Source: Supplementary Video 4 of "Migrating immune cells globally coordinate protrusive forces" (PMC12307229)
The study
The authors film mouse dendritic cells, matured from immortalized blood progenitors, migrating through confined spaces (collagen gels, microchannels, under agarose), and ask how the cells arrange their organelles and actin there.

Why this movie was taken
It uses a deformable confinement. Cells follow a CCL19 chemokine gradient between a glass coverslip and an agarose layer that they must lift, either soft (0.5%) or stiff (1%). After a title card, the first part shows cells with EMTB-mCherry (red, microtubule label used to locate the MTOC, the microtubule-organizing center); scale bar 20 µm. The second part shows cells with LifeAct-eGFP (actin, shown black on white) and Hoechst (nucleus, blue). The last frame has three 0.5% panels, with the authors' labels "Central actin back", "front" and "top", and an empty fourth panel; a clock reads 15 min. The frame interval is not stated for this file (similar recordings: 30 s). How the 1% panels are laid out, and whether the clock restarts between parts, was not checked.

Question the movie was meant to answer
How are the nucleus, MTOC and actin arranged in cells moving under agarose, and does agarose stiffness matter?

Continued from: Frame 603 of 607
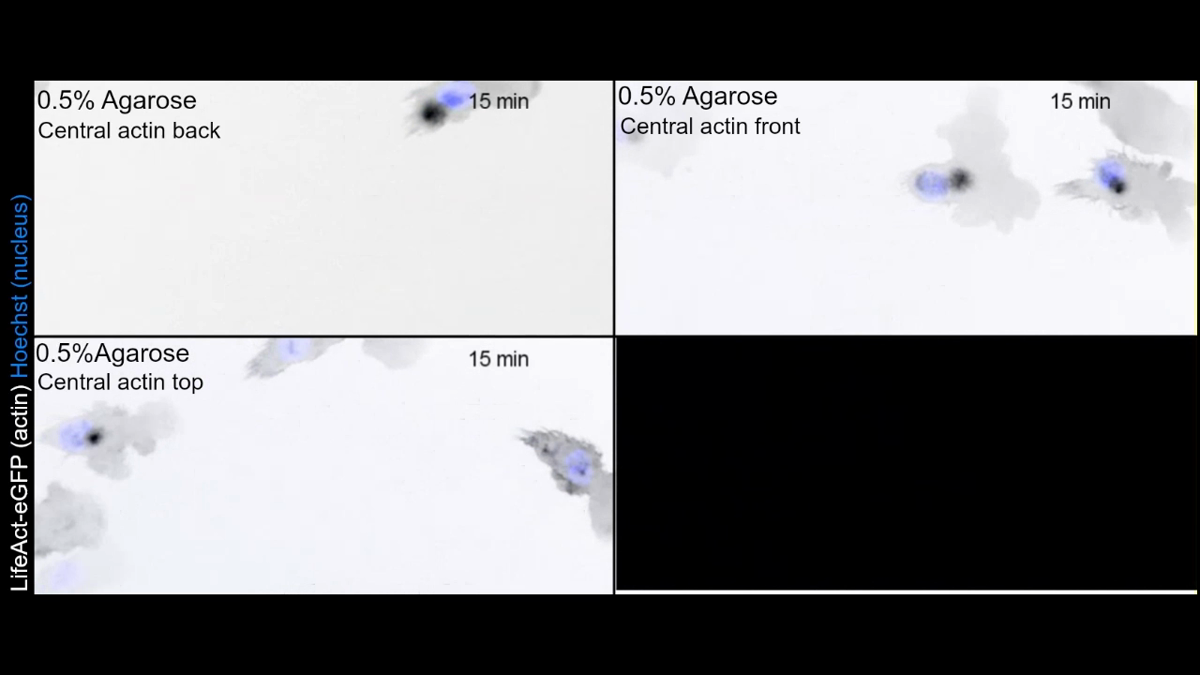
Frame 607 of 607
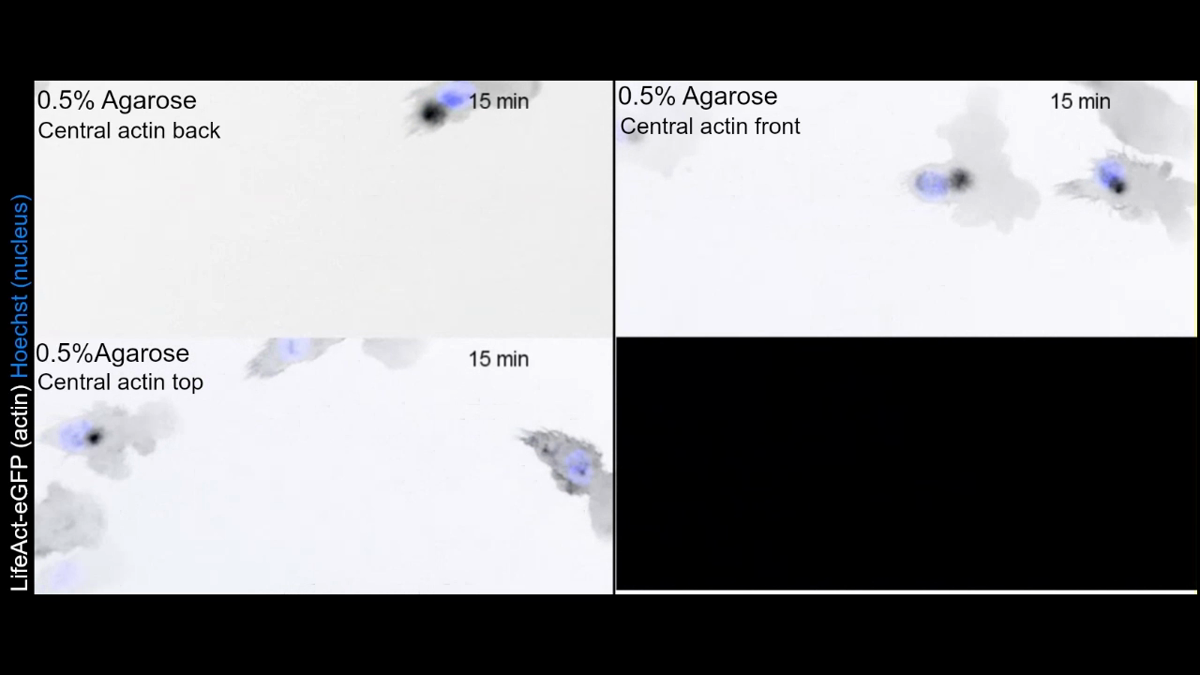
The dendritic cells show no change here: every nucleus, actin pool and lamella outline matches the previous frame, and the clock still reads 15 min. The recording is being held on its last image, so this stillness says nothing about migration stopping or actin becoming stable.

The cells therefore end with central actin behind the nucleus in the "back" cell, ahead of it in both "front" cells, and only scattered around it in the "top" cell. Across the movie, dendritic cells moved under soft agarose with either the MTOC or the actin pool on different sides of the nucleus, so no single order is required. The pool could also fade and regrow, which suggests local assembly. Whether it pushes the gel up would need a side view or a force measurement, and its link to the MTOC would need both markers in one cell.

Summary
Mature dendritic cells crawl under agarose by spreading thin fronts, selecting among competing lobes and bringing the nucleus along behind. In the EMTB-mCherry part (0–7 min), the "back" and "side" cells under 0.5% agarose kept the MTOC behind or beside the nucleus. The 0.5% "front" cell swung its MTOC from the nucleus's flank, about 60° off the line of travel, to directly ahead by 4 min; the single 1% cell had it ahead throughout. In the LifeAct-eGFP part (0–15 min), most of a different set of cells held a dense actin pool near the nucleus, distinct from their thin lamellae. The "back" cell's pool trailed the nucleus through several turns, including sharp ones near 10 and 12 min. The left "front" cell and the 1% cell kept theirs ahead. The right-hand "front" cell lost its pool at 2.5–4 min and again at 10–11 min, regrowing it each time. In the "top" cell, dense actin covered the nucleus only briefly, near 5 and 8 min. In zebrafish neutrophils, Cdc42 and WASP build central actin that pushes surrounding cells apart (PMC12889812); in this movie, pushing on the gel is inferred.

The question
The movie answers this partly. It shows clearly that soft confinement permits several arrangements: MTOC behind, beside or ahead of the nucleus (frames 243–295), and actin behind, over or ahead of it (frames 423–603). One cell re-oriented its MTOC from flank to front while migrating (frames 243–295); no front-to-back reversal is seen. Central actin also occurs under 1% agarose (frames 423–597). The stiffness question stays open, with one arrowed 1% MTOC cell and one 1% actin cell, both of the "front" class. Panels were chosen by class, so frequencies are unknown, and no unconfined control shows that confinement induces re-orientation or the pool. MTOC and actin were not imaged together here. In another recording from this study, a bead in the agarose rose as a cell passed beneath, stood highest as the actin pool arrived ahead of the nucleus, and sank back afterwards, which fits lifting by the pool but was not measured in these cells.

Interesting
The right-hand "front" cell twice lost and rebuilt its pool, both times as old lobes collapsed into dense, spiky edges and a new lamella spread (2–5 and 9–12 min). Fronts and pool may share limited actin or Arp2/3, or load may have changed; the authors title another video as showing that central and leading-edge actin communicate. The left-hand pool in the same field stayed dense, so focus drift is unlikely and local reassembly likely. Fast z-stacks with Arp2/3 inhibition, or photobleaching the pool, would test this.

One neighbour in the "top" panel travelled far with little visible pool (about 80 µm in 6 min). A dense pool may be unnecessary where gel is already lifted, or reporter expression may be low. I am unsure. Mapping gel height with beads, alongside a second actin label, would separate these.

The 1% actin cell had a smooth, rounded rear, as did a wild-type 1% cell in another recording of this study, whereas 0.5% rears were often spiky, like retraction fibres. Stiffer gel might alter rear adhesion or contraction, but the 1% EMTB-mCherry cell drew out a pointed tail, so confidence is low. Many cells at each stiffness, with integrin or myosin II blocked, would test it.

